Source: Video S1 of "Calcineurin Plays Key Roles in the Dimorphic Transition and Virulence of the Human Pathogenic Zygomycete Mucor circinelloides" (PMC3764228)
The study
M. circinelloides is a human pathogen that can grow in two forms, as filaments (hyphae) or as multi-budded yeast. The authors use calcineurin inhibitors such as FK506, and mutants in calcineurin subunit genes, to test whether this phosphatase has a role in the fungus's growth form and virulence.

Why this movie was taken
It is the untreated wild-type reference for companion movies of drug-treated and mutant cells. Strain R7B (leuA-, CBS277.49 background) was grown on solid YPD medium with air and no drug. It is a single greyscale transmitted-light field; no fluorescent marker is mentioned. The paper does not say what was inoculated for this movie; other time-lapses in the study start from spores. Playback is 900x; the methods give one image every 30 s at 30 frames per second for the germination time-lapses, which matches, but some frames in this file are repeated. No clock or scale bar is visible in the two frames checked, and the total duration is not stated.

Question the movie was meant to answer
How do the shape and growth of untreated wild-type cells change over time on this medium in air?

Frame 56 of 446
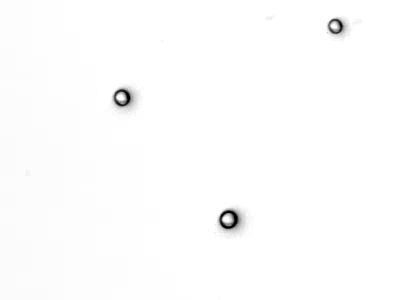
These three separate, round wild-type *Mucor circinelloides* cells are already swelling, but none has visibly committed to either growth form: there is no germ tube or bud. They are probably sporangiospores, the asexual spores, although the inoculum is not stated. Since the movie began each has widened by about a quarter, roughly doubling its volume if near-spherical.

In other work, a *Mucor* spore given nutrients takes up water, resumes metabolism and swells, adding membrane and wall over its whole surface. It then polarises: secretory vesicles carry wall-building enzymes and membrane to one site, where turgor drives out a germ tube that becomes a largely aseptate, multinucleate hypha. Air normally favours this route, whereas low oxygen with high CO2 favours multi-budded yeast (PMC6989107). The study asks whether calcineurin, a phosphatase activated by calcium and calmodulin, helps choose between them. FK506 blocks it as a complex with the protein FKBP12, so this drug-free field shows what cells do with calcineurin intact.

The smooth, nearly circular outlines mean no site of polarised growth is yet detectable. The cells differ modestly in diameter and have kept the same size order from the first frame while growing by similar proportions, so they probably began at different sizes. The heavy dark rim is mostly refraction at the cell edge, so it does not measure wall thickness.

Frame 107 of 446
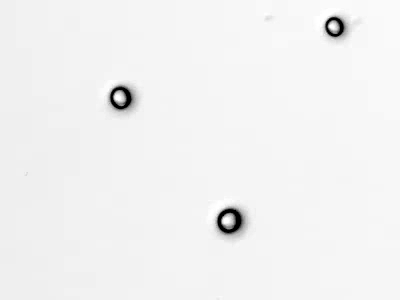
All three cells are still swelling, the growth phase that precedes choosing a site for a tube or bud. Each is roughly a quarter to a third wider than before, so its volume has perhaps doubled if it is near-spherical. The rims are also darker and thicker, which may exaggerate the gain, but the bright interiors have widened too. This strengthens the case that these are germinating spores.

Swelling probably combines water uptake with new membrane and wall inserted around most of the surface, since water alone would stretch a stiff wall only so far. All three cells stay within about 7% of round, little changed from before, so expansion is still nearly even, and none has a local bulge that would mark a growing tip.

The cells enlarged by similar proportions and kept their size order, suggesting a shared response to the medium and making unequal starting sizes a likelier source of their differences than one cell lagging.

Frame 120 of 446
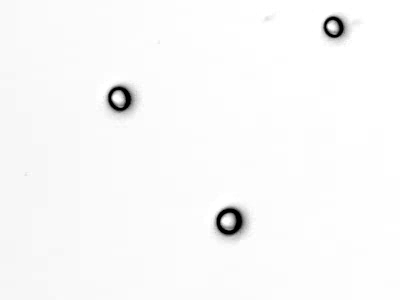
All three cells are still swelling and have not switched to growth at a single site. Each gains only about 7 to 9% in diameter, or roughly a quarter in volume, in small increments shared by all three. Per frame that is about the same proportional pace as before, so expansion shows no clear sign of slowing.

Steady enlargement suggests that turgor and wall loosening remain balanced by delivery of new wall material over much of the surface. The middle-sized cell departs from round by only about 6%, no more than its neighbours, and its outline is smooth all round, so there is no emerging tip. The rim is heavier on the same side of every cell, which points to the lighting rather than to polarity.

Internal polarity could already be forming, as it does before tube emergence in other filamentous fungi, but transmitted light would not reveal it. Tube or bud remains undecided by eye.

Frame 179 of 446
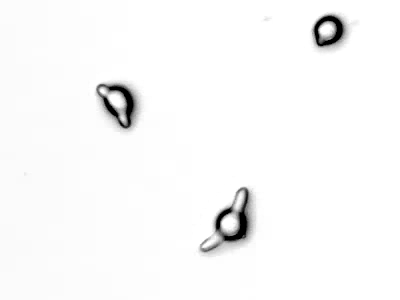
The cells have switched from swelling to polarised growth, and the largest is clearly taking the hyphal route. It has two germ tubes on nearly opposite sides, each longer than wide, with a fairly even width and a rounded tip. A yeast bud would more likely round up on a narrow neck. The middle cell has two shorter outgrowths; one is still knob-like and could pass for a bud on shape alone. The smallest has a single pointed bulge.

Tube shape implies that new wall is now added mainly at each tip, probably by actin-guided vesicle delivery, while the flanks stiffen against turgor. Two tubes per cell mean that one polarity site did not suppress a second. A slight bump on the largest cell might be a third site.

The bodies swelled on until they polarised. Outgrowths first show on the largest cell near frame 145, the middle near 160 and the smallest near 175, and the bodies have widened since frame 120 by about a fifth, a quarter and nearly two fifths respectively. They now differ by only about a tenth, so the smaller cells have nearly caught up. Polarity may wait for a common size: in other work small *M. circinelloides* spores swell until they match large ones before sending out tubes (PMC3116813). Three cells cannot establish it here.

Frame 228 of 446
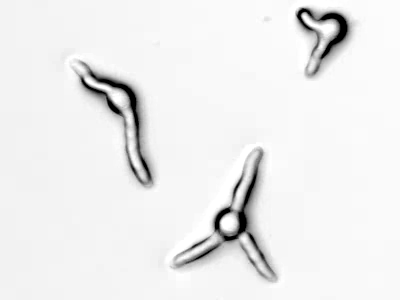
All three cells are now elongating as hyphae, and new growth sites keep opening. The slight bump on the largest cell was indeed a third site: it began as a bud-like knob, then became a tube, as did the middle cell's ambiguous knob. The smallest cell has lengthened its first tube and added a second beside it, so it lagged rather than chose another form.

The largest cell's body has not measurably widened while its first two tubes have lengthened two- to nearly threefold, so growth there is now almost entirely at the tips. No septa or branches are evident.

Tips of one cell grow at different speeds. The largest cell's third tube recently advanced about twice as fast as its siblings and nearly matches them. In the middle cell, the longer tube slowed while the shorter sped up. Probably vesicles and cytoplasm are shared unevenly among competing tips, although growth out of the focal plane could mimic slowing.

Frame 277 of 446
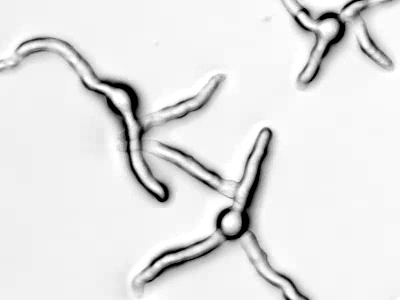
The germlings are now branching, and growth has moved from some older tips to new ones. The largest cell starts a side bump near the base of one germ tube; it becomes a branch several body diameters long while the parent tube's tip almost stops. The middle cell repeats this: its lower tube slows first, then branches near the spore body. The smallest cell opens a third site, and that tube soon forks close to its base.

Other tubes advance quickly, three leaving the field, so this is not general arrest. Probably vesicles and cytoplasm in a shared, aseptate compartment are redirected to stronger tips, although a stalled tip could instead be growing out of focus. The largest cell's lagging tube later speeds up again, so slowing is reversible.

Its branch meets the middle cell's tube and reappears faintly beyond it, suggesting crossing at another depth rather than fusion. No yeast buds appear.

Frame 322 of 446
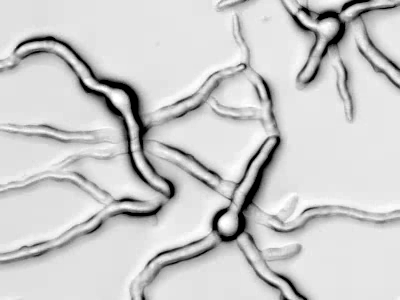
The three germlings are becoming a young mycelium, because older tubes resume growth and new branches open. The middle cell's stalled lower tube restarts with a sharp backward turn, forks, and leaves the field. The largest cell's upper tube darkens at its end, then sends out a narrower hypha at an angle. These kinks hint that both tips grew out of focus before levelling off, which weakens my earlier claim that growth was redirected away from them.

Other sites still differ. Two hyphae advance beyond the crossing under the middle cell's tube, supporting passage at another depth; one exits quickly while the other pauses. The largest cell gains a fast branch with one short, stalled arm, and a side shoot on its third tube that also stalls while short. A second shoot, from its restarted upper hypha, does not stall: within about a dozen frames it reaches the middle cell's branch and starts to cross it. The smallest sends out a thin hypha beside its static tube.

Hyphae from different germlings now touch. The restarted upper hypha also meets the paused tip of the middle cell's branch, and a thin hypha then extends beyond; fusion is not shown. With calcineurin uninhibited, growth remains hyphal, without yeast buds.

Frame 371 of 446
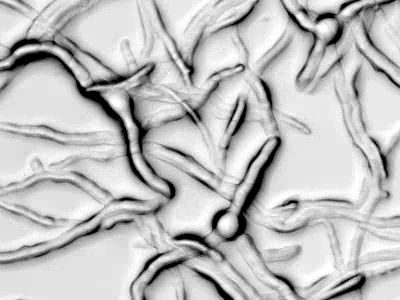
The young mycelium is now filling the gaps between germlings, because actively growing tips are multiplying while older segments stay in place; open ground falls from about half of the field to a quarter. The smallest cell's thin hypha keeps elongating, then passes the largest cell's lateral hypha and continues beyond it. The shoot from the largest cell's upper hypha re-emerges on the far side of the middle cell's branch, runs past that cell's body and on along its upper tube, and makes a side shoot of its own; this contact is therefore a crossing. The shoot at the middle cell's sharp bend reaches the largest cell's lower tube.

Other tips enter from outside the field, from unseen neighbours or from hyphae that left earlier. Meanwhile the three spore bodies barely change, and the largest cell's short lower side shoot and the smallest cell's blunt tube remain static. Longer hyphae probably supply more cytoplasm and vesicles, supporting more tips at once.

Dark segments appear late with no visible connection, including one lying across the middle cell, so hyphae are probably layering in depth. Most contacts look like crossings, and fusion is still not shown. Even when crowded, these untreated cells show no clear yeast buds.

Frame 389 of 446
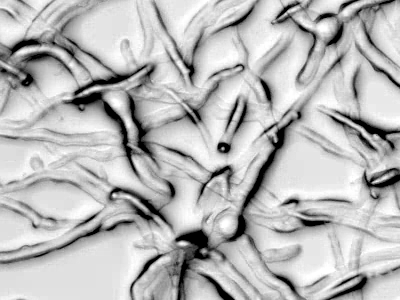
The mycelium is becoming layered, as tips grow over and under established hyphae. The dark segment lying across the middle cell proves to be a growing hypha: one end extends away past the body, supporting my reading of layering in depth. A hypha from the smallest cell's side reaches the bend of the largest cell's upper tube, apparently passes it, then bears small knobs. These are probably new branch sites, since earlier knobs here became tubes. A second hypha grows away from that bend to a neighbouring hypha and appears to pass beneath it; fusion remains unproven.

Between the middle and largest cells, another tip becomes a dark spot and stops advancing, perhaps because it has turned steeply out of the plane, possibly into air. Dark-edged wedges now span hyphae near the largest cell; I suspect liquid menisci as hyphae lift from the medium, but overlapping hyphae could look similar. Newly visible tips extend within minutes while spore bodies barely change, so growth remains hyphal and tip-driven.

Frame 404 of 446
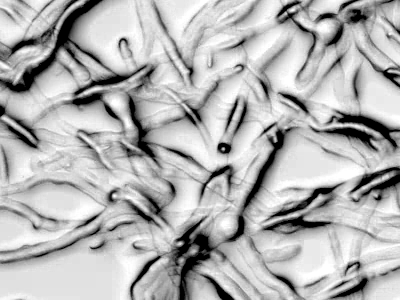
The mycelium is still thickening in layers, as tips from beyond the field grow across established hyphae within minutes. One arrives near the bend of the largest cell's upper tube, turns sharply and continues over the smallest cell's hypha, so this contact is a crossing. Below it, another advances more than three spore-body diameters to come close to the largest cell's flank. A third, edged by a broad dark border, follows older hyphae to the arched upper tube of the middle cell and pushes on over it. A hypha that lies across the smallest cell's left tube also lengthens and passes over its neighbours; its origin is hidden. New hyphae overlie the middle cell's tubes.

The knobs near the bend have not lengthened, and one is lost from view as the new hypha crosses it, so my reading of them as branch sites is unsupported.

The dark wedge beside the largest cell breaks into several edges. The border around the third hypha advances with its tip, as a liquid film carried along by a growing hypha would, although overlapping hyphae could look similar. The spore bodies and the stopped dark-spot tip hardly change, so growth remains tip-driven, with no clear yeast buds.

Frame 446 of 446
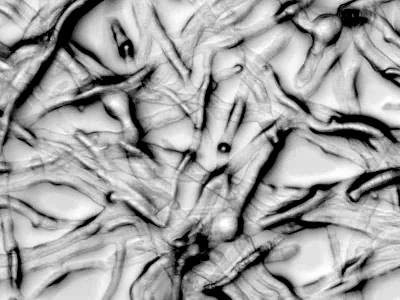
The mycelium keeps filling its open ground by rapid tip growth, from about an eighth of the field to a twentieth, ending the movie as a dense, layered hyphal mat. One hypha appears between the middle and smallest cells and grows about five or six spore-body diameters, crossing several others and ending between the middle cell's lower tube and the largest cell, between one and two diameters short of the latter. The thick hypha beside the middle cell extends past its former end and over a neighbour. Another quickly crosses the largest cell's lower tubes, then stops lengthening visibly. In one of the last large gaps, a short stub becomes a tube that leaves the field, and other hyphae enter, whereas the gap along the largest cell's upper tube stays mostly open.

Beside the middle cell's upper tube, a short hypha gains a dark collar at its tip; the collar then stays nearly fixed while the tip slowly advances beyond. A liquid meniscus where the hypha lifts off the medium could do this, but the view lacks depth to prove it.

The spore bodies remain nearly unchanged, and no yeast buds are evident. Untreated cells thus followed swelling, germ tubes and branching; showing that calcineurin is required needs the inhibitor and mutant movies.

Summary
Three wild-type cells, probably sporangiospores, grew first over their whole surface and then at tips. Times are approximate, assuming 30 s per file frame, which the file itself cannot confirm. All three were swelling from the first frame and stayed round to frame 120 (60 min). Outgrowths appeared on the largest cell near frame 145 (about 73 min), the middle near 160 (80 min) and the smallest near 175 (88 min). Between frames 56 and 179 the bodies widened about 1.7 to 2 times, perhaps five to seven times the volume if near-spherical. Water uptake and new wall over most of the surface would explain this.

Elongation then shifted to the tips, probably through vesicle delivery there, while the bodies barely widened. Tubes began to branch near frames 240 to 265 (120 to 133 min), sometimes near the spore body, while some older tips paused. Two restarted with a kink between about frames 284 and 300 (142 to 150 min). Crossing hyphae, some from outside the field after about frame 325, built a layered mat by frame 446 (about 3.7 h), when only about a twentieth of the field was still open.

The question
For these three cells the movie answers clearly: on YPD with air and no drug they swell evenly, put out several germ tubes each, and branch into a mycelium. Frames 1 to 120 show swelling, 145 to 190 the switch to tubes, 277 branching, and 389 to 446 the dense mat. Early knobs resembled buds but became tubes, and I saw no clear yeast buds, although crowding limits the late view. In the companion FK506 movie the followed cell instead bears several outgrowths that stay rounded.

As a population measure the answer is partial: three cells, no clock or scale bar, and an unstated inoculum prevent firm rates. The movie cannot show that calcineurin is needed; that comparison requires the inhibitor and mutant movies. Other work reports yeast growth when calcineurin is inhibited or its regulatory subunit is lost (PMC6989107).

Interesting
Larger spores polarised first, yet all three did so at nearly the same body size: diameters that differed by about a quarter at the start differed by about a tenth at frame 179. A size threshold, rather than elapsed time, may trigger polarity. This fits earlier work in which small *M. circinelloides* spores swelled to the size of large ones before sending out tubes (PMC3116813), but three cells are weak evidence. Sort spores by size, stain nuclei, and record body size and time at the first tube in many cells.

Some tips paused while sibling tubes grew, and two later restarted with a kink (frames 277 to 322). Tips may compete for vesicles and cytoplasm, or may have grown out of focus. I am undecided. Z-stacks with a membrane dye such as FM4-64 would show whether paused tips keep their vesicle supply; severing a fast sibling would test competition.

One tip became a dark spot and stayed put (from about frame 373 to the end), while dark wedges and collars appeared around other hyphae. These could be hyphae rising into air and trapping liquid, an early aerial mycelium. Confidence is low. Side-view or confocal imaging, or covering the colony with liquid, would test it.

